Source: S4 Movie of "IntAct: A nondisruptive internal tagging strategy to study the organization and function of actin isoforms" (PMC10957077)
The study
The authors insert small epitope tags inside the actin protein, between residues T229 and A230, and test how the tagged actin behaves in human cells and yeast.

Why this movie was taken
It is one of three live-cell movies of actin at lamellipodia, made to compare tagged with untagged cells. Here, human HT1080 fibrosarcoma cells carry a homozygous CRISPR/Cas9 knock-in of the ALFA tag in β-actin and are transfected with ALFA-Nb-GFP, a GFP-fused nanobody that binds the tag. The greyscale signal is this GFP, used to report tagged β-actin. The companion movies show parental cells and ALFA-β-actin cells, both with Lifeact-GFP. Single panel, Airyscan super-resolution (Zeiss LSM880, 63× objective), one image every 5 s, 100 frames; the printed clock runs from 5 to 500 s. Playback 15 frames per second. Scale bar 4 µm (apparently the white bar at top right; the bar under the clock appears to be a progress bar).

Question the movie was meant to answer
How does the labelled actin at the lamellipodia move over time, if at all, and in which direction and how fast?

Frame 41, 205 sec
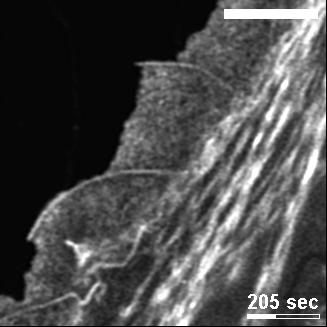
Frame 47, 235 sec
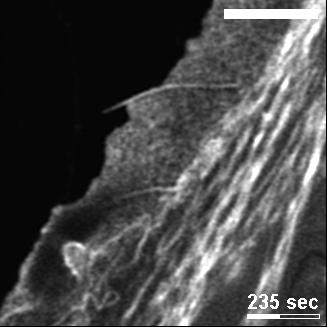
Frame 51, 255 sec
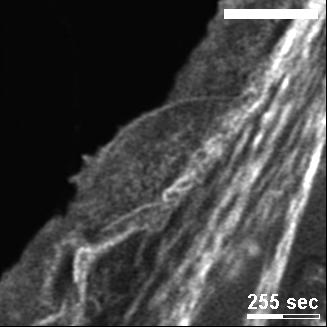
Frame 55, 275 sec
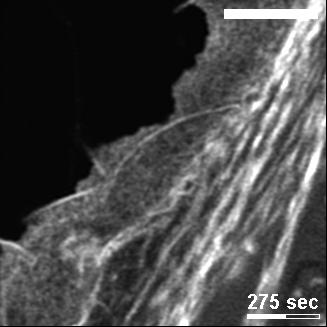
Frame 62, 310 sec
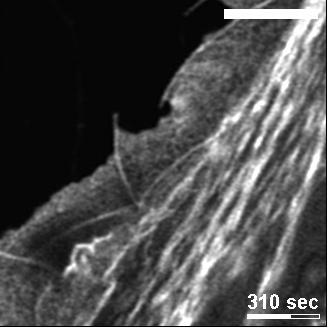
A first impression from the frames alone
Two new filopodia arise where a folded filopodium's tip merges with the edge. Seen: the upper filopodium's tip sweeps along the edge until about 245 s. At 255 s two small spikes stand near the outer end of the resulting arc. One becomes the lower filopodium (270-285 s) and the other the tall spike (270-340 s). At 285-300 s the inner ends of both and the end of the arc converge on one node, which moves inward at nearly 3 µm/min by eye until about 310 s, then at roughly 1 µm/min. Inference: tip machinery may survive folding, split and seed daughter filopodia, making one bundle the parent of the next. Known background: tip complexes can slide, merge and split along an edge in other cells. One clear case; chance proximity remains possible.

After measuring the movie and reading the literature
A folded filopodium gives way to two filopodia
In one of six folds seen in one cell, a thin finger-like protrusion folded flat onto the cell's edge and within ten seconds two fingers stood near its old tip; one may be the old tip still sliding along and the other a new offshoot, but nothing in the movie marks the tip itself.

The deciding test could not be run: no tip protein was imaged, so survival and division of the old tip are inferred. The event is clear in 1 of about 6 folds, in one cell.

The lamellipodium of this HT1080 cell carries long, slender filopodia that lean over, are swept along the margin and end up embedded as arcs. The question was whether one such fold, completed at 250 s, gave rise to two new filopodia.

The observed sequence is real. The upper filopodium's tip slides down the edge with increasing speed, 3 to 9 µm/min. At 250 s it is flush with the margin, and at 255 s two spikes stand about 1.2 µm apart, either side of where that tip should be. Both become filopodia.

Following the actin mesh sharpens the picture. The network flows inward at 2.4-3.5 µm/min. The bright node where the arc meets the tall filopodium moves with it, and carrying the node backward places it at the margin at 250 s, within 0.4 µm of the extrapolated tip. This supports local descent for the tall filopodium, though the arc's visible end carries back to a point 0.5 µm away and rim brightness did not pin the tip down.

The first reader's wording needs two changes. First, perhaps only one filopodium is new. The lower spike keeps the old direction and lies 0.28 µm from where an accelerating tip should be; but constant speed gives 0.60 µm, against 0.81 for the upper, and the step needs 11.8 µm/min, unmatched elsewhere. Second, the three bundles do not all meet. The tall filopodium and the arc join visibly only from 285 s, and the lower base stays about 0.6 µm away with a weak link. The join might be zippering, or a hidden part coming into focus.

Chance is a poor account of two births here but a fair one of a single birth near some fold. The other five folds give one possible repeat, one ambiguous case and three without a lasting spike. The companion Lifeact movies show bundles merging but no folds to test.

The source paper uses the movie for flow kymographs only. Renewed growth from an old tip in a new direction is published, as are lateral drift, fusion and buckling. Two successors after folding were not found in what I could search, a modest extension. Faster imaging of VASP or myosin X through many folds would settle it: one spot splitting in two supports descent; a spot lost and a new one recruited refutes it.

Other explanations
(a) Independent births at a protruding edge. With 6-14 births per 500 s on 16.1 µm of edge (a rough count), two births within 1.0-1.5 µm and 10 s of one fold have p about 0.0001-0.0013, or 0.0007-0.008 over six folds; one birth near any of six folds has p 0.09-0.27. The test is post hoc and assumes uniform births, so one independent birth beside a surviving tip stays open. Likelihood 0.15. (b) Single tip reversing: the upper spike is the old tip with its drift reversed and the lower one is new. For: the bend is continuous with the upper filopodium, and 245-255 s needs only 4.5 µm/min; against: direction and accelerating speed fit the lower spike better. Likelihood 0.2. (c) Fold-induced nucleation: the flattened edge or corner recruits a new complex without descent. Actin images cannot exclude it. Likelihood 0.1-0.15. (d) Artefact of splicing, focus or overlay: not supported, as mesh correlation is mostly about 0.8-0.95 and flow is smooth through the event; a focus change could still explain why the join appears only at 285 s. (e) Zippering of independent bases after the event: the apparent upper-root step of 8.4 µm/min at 280-285 s against a flow of 2.8 means part of the convergence may be secondary.

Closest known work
Nearest: PMC5651867 (passages read): myosin X puncta slide along the edge and fuse to start filopodia, and filopodia bend and start a second extension in a new direction from the old tip, with Arp2/3, vinculin and integrin at the bend. Same: new growth from an old tip with a bend. Differs: a free filopodium with overexpressed myosin X, and one successor. PMC7296148 (passages read): embedded actin bundles in fibroblasts drift laterally at v_lateral = v_retro·tan(tilt), tips merge and zipper, and bundles buckle, break and continue at a changed angle. Same: lateral drift of tilted bundles, so fast sliding of a nearly edge-parallel bundle is expected. Differs: it describes fusion; no splitting was found in the passages read. PMC2910478 (passages read): lateral filopodia in B16F1 cells sweep along the lamellipodium, change direction, fuse and form arcs with myosin II. Same: sliding, and filopodia becoming arcs. Differs: no renewed outgrowth from the tip in the passages read. What is left as new: two filopodia, rather than one, near the tip of a filopodium that had folded into the lamellipodium, seen clearly once. Svitkina et al. 2003 and Cheng and Mullins (tip complexes merging and splitting) are recalled from memory only; searches did not return them, and they may already cover this.

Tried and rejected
Automatic spike census: linking errors (one track ran 62 frames across different filopodia) made its births unreliable, so births were bracketed as 6-14. Direct ridge link at 260-280 s: negative; the same measure does read a ridge at 285-295 s. Rim brightness along the edge did not sharply mark the tip at 250 s: it is 1.22 at (91,151) and down to 0.99 at (85,165), so the node's back-projected point lies at or just past the measured end of the rim. Flow patches near the tall spike at 280-310 s locked onto the spike and were not used. Other S4 folds, read by eye: 15-25 s, a spike 25 s later, over 1.5 µm away beside a blurred edge (ambiguous); 200-215 s, no clear new spike before the tip meets the lower lobe; 310-315 s, a spike nearby at 330 s (possible repeat, not back-projected); 350-355 s, only short-lived jagged bumps; 425-430 s, none. So folding does not regularly produce daughters.

